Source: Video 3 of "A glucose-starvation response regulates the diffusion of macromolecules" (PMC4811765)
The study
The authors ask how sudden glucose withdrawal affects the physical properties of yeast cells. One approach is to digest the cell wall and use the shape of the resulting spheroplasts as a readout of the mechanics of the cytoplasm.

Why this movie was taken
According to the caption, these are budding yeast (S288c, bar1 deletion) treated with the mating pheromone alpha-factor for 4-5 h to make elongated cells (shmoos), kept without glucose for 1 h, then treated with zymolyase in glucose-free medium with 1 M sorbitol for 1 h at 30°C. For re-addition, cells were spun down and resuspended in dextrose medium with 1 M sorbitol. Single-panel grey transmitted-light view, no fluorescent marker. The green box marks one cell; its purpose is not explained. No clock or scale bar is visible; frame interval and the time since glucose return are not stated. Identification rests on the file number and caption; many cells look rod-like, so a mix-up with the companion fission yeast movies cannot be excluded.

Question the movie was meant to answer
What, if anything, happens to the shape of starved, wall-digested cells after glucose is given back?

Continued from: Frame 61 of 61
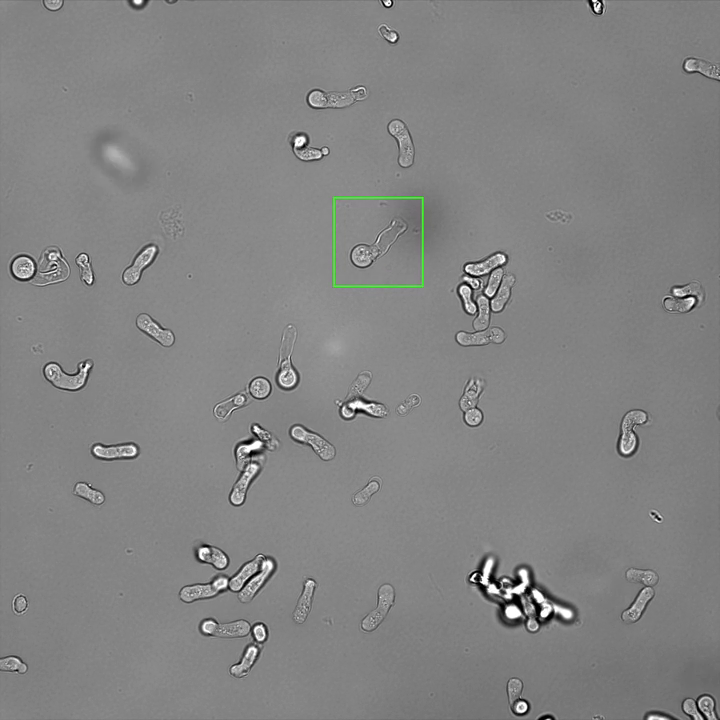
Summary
These cells have a partly digested wall around a protoplast, and membrane tension or residual turgor should round any part that escapes. Most cells stayed elongated at first, but two began to reshape within frames 8-15: the boxed cell, whose far tip became blunt and granule-free, and the curved cell at the left margin, whose free end swelled. From frame 16 to about 40 the left-margin cell drew its contents steadily into a sphere, leaving an envelope that kept its bend. The boxed cell followed more slowly: its contents left the cap from about frame 19, a bulb was plain by frames 25-27, and by frame 61 a granular sphere sat beside an almost empty, still bent sleeve, the bulb having widened by about 45% since frame 23. The cell below the cluster bulged from about frame 21 and grew to the end. The upright cell left of centre had a basal bulb by about frame 27 and withdrew from its upper tip from about frame 33. The rod to its right, the capped cell above the box and a cell in the bright clump also formed round ends. Many cells stayed long. Residual wall preserves the outline of the sleeves, while local wall failure and a fluid cytoplasm together permit release. The frame interval is unknown.

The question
Largely answered, with the companion movies. After glucose return, some cells round up by gradually releasing protoplast from their old wall, at different times; many keep their starved shape to the end. In the companion movie of cells kept without glucose, many protoplasts also pull away from their walls, yet nearly all stay bent or elongated, with only a few small round bodies, so the wall alone does not explain their shape. Shmoos never starved mostly push out spheres, as the re-fed cells here do. Glucose therefore probably restored the ability to flow and round, in line with acidified fission yeast spheroplasts that round up in glucose medium (PMC4850707). Limits remain: these are separate samples, not one cell before and after; renewed turgor could help drive extrusion; and a cell that stays long may still be confined by wall. The cells match the budding yeast companions, not the straight rods of the fission yeast movies.

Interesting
1. In the clearest cases protoplast leaves near a cell end, and in the boxed and capped cells opposite the cap. Wall at growth tips or old division sites may be weakest. Fairly sure of the location, unsure of the cause. Label old and new wall before digestion, then map exit sites.

2. The emerging bulb is often smooth and granule-free at first, and granules enter many frames later (boxed cell, cell below the cluster; the capped cell's granules still lag at the end). Cytosol may flow before larger structures can, or a vacuole may sit at the front. Sure of the order, unsure of the cause. Image cytosolic and vacuolar markers with tracers of several sizes during extrusion, with and without glucose.

3. Some sleeves keep a round body after a sphere has formed (left-margin cell and the newcomer at frame 31), whereas the boxed cell's remnant shrank away. Protoplasts may split at a narrow gap, stranding a vacuole, nucleus or cytoplasmic fragment. Moderately sure the bodies are cellular, unsure of their identity. Image membrane, nuclear and vacuolar markers, and test which parts stay viable.

